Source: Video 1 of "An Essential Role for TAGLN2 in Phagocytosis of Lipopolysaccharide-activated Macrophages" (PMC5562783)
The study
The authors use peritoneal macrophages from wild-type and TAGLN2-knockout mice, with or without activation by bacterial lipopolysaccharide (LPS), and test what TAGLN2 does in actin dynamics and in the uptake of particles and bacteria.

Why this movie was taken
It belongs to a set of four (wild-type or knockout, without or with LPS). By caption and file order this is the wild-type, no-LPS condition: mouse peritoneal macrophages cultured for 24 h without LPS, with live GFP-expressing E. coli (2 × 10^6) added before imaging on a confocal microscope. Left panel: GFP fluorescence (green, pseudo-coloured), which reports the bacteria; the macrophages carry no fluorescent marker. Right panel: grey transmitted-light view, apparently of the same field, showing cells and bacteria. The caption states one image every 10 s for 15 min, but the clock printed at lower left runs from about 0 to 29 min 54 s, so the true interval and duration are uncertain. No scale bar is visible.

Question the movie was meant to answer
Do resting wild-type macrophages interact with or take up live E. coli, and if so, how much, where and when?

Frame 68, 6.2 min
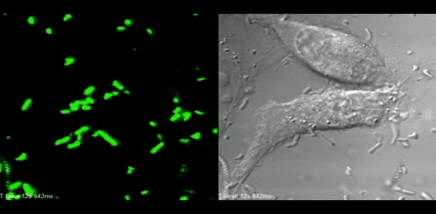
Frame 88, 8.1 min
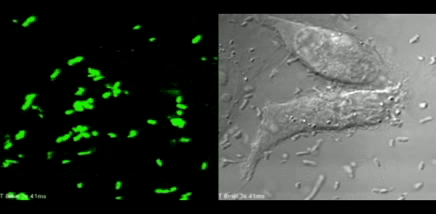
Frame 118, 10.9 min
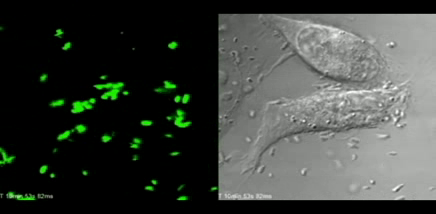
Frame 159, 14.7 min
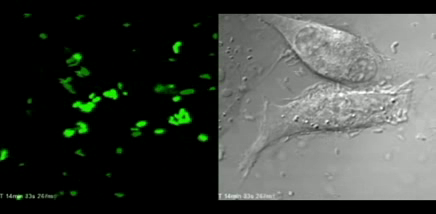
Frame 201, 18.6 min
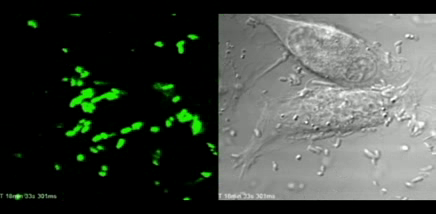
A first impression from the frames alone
Probably internalised bacteria stop just inside the cell edge and stay bright for over 20 min. The GFP groups end up outlining the lower cell like a broken ring, while its centre stays almost free of GFP. The upper group lies inside the outline by about 6 min but never moves to the cell centre, and it is still bright at 29.9 min. Phagosomes in macrophages normally move inward and acidify within minutes to tens of minutes. Three explanations remain: phagosomes parked in cortical actin, cups that never sealed, or rods pinned above or beneath the cell. A cortical hold in a cell with little TAGLN2 would be a specific and testable actin phenotype. This is an inference from a view without depth.

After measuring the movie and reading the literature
Bacteria ring the macrophage's edge, inside or outside unknown
In one resting macrophage live E. coli collect in a bright, slow-moving ring along the cell edge, but one optical section cannot show whether they are inside, and a similar ring forms in the one LPS-treated normal cell filmed.

What cannot be decided comes first: no z-stack, outside stain, membrane, actin or pH signal exists in this movie, so whether the bacteria are inside the cell is untested, and so is any actin hold.

What is seen, in 1 of 2 cells in the field, is that live E. coli gather along the margin and by the end outline the cell as a broken ring with an empty centre. A box in the core contains no GFP in 324 frames, and ring rods are as bright as a rod stuck on glass, although the display is near its ceiling.

The ring is less static than described. The upper group advances from y=105 to 112 and then stops; the gap between groups at the tail base falls from 20 to 6-7 px. Held GFP over 10 px deep rises from 0.5% to 14.5%, against 34% if evenly spread. Much of the GFP arrived after 15 min, so only an early part has waited over 20 min. The right-hand clump looks extracellular, and one tracked lower rod simply moved outward with the cell edge.

I tested whether held rods become covered by the cell. One upper event kept GFP while its DIC contrast fell from 35 to 12. This did not generalise: 3 of 22 newly held patches lost over 40% of their contrast, one of them away from the cell body, while 11 of 22 kept at least 85%. Internalisation of most rods is therefore not supported by this test, nor excluded by it.

The empty centre has a plain reading. Swimming rods never cross the cell bodies in this section, and the WT+LPS movie shows rods over the cell in DIC with no GFP. A thin section through a narrow cell, whose core may be nucleus (inferred), would show rods at the rim only.

The low-TAGLN2 idea is disfavoured. The WT+LPS cell forms a large ring, and LPS raises TAGLN2 in the paper's blot and staining. The KO+LPS cell has scattered rods; inward motion there is partly the cell's own. KO without LPS is not testable. With one field per condition, no effect of TAGLN2 on position can be claimed either way.

The paper uses these movies for the amount of uptake and its SEM shows rods in open edge ruffles. Long E. coli contacts at macrophage edges, slow entry and phagosome pauses are known. This is a real, ordinary case of edge capture.

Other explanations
(1) Sealed phagosomes pausing at the periphery for ordinary reasons (about 15%). For: low DIC contrast and inward position of part of the upper group; 2 um bead phagosomes spend 41% of the time passive. Against: sealing shown for 0 rods; most newly held patches did not lose DIC contrast.
(2) Cortical-actin hold because TAGLN2 is low (about 2%). For: position only. Against: a large ring in the 1 WT+LPS cell, a condition with high TAGLN2 on the paper's blot and immunofluorescence; no actin signal. KO+LPS does not refute or support it: one held patch moved inward from about x=65 to 100, but nearby vesicles moved about 11 px the same way, so part of that motion is the cell's own. n = 1 cell per condition.
(3) Rods wholly beneath the cell or stuck to glass (about 7%). For: upper group nearly fixed in the lab frame. Against: early rods at x=45 were carried to x=65-70 with the retracting tail; the tracked lower rod moved with the edge.
(4) Display, drift or registration artefact (about 1%). Against: ring seen in medians registered to DIC.
(5) Failed acidification: not testable; GFP is near its display ceiling and entry is undated.

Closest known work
Nearest: PMC3791455 (opened). Macrophages keep contact with surface-bound E. coli by filopodia for up to 40 min, then push a lamellipodium beneath and engulf. Same: long-lived E. coli contact at the edge. Differs: surface-bound fimbriated bacteria, contacts known to be outside. Left as new: only the description of a slowly deepening ring in 2 cells.
PMC5719076 (opened): 1 um phagosomes move back and forth, 2 um ones pause (41% passive), 3 um ones go to the nucleus. Same: no steady inward travel for small phagosomes. Differs: internal beads, no 20 min hold shown.
PMC7948798 (opened): cups from ruffles and slow (10-25 min), sometimes partial, sinking in peritoneal macrophages. Differs: opsonised red cells; slow mode seen mainly after ITAM or Syk loss.
PMC7744523 (opened): F-actin round phagosomes blocks lysosome fusion; pH below 5.5 only at 2 h. Differs: HL60 cells, zymosan.
PMC5897098 (abstract opening only): unsealed phagosomes with an actin cuff on Candida hyphae.
PMC8060441 (abstract opening only): TAGLN2 review. A search naming TAGLN2, macrophage and phagosome found no paper on TAGLN2 and phagosome position.

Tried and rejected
Loss of DIC contrast as a sign of uptake: tried on all newly held patches and not general (3 of 22 main, 15 of 45 WT+LPS, 2 of 7 KO+LPS), with a false positive away from the cell body at the field border; it uses fixed pixels and cannot separate rods that move. Swimmer-exclusion footprint failed for WT+LPS by leaking over glass (its depth fractions, 46-60% against 42-54% uniform, showed no edge bias and were discarded); replaced by a hand outline, which is subjective. KO+LPS depth (19-35% deeper than 10 px against 44-54% uniform) also shows some edge bias, but the cell is cut by the frame. DIC registration of the neighbour cell was unstable. 'Several KO rods drift inward' was withdrawn as evidence after vesicles were found to shift about 11 px too. Fixed-box GFP of the captured rods fell from 216 to about 100 px as they left the box.

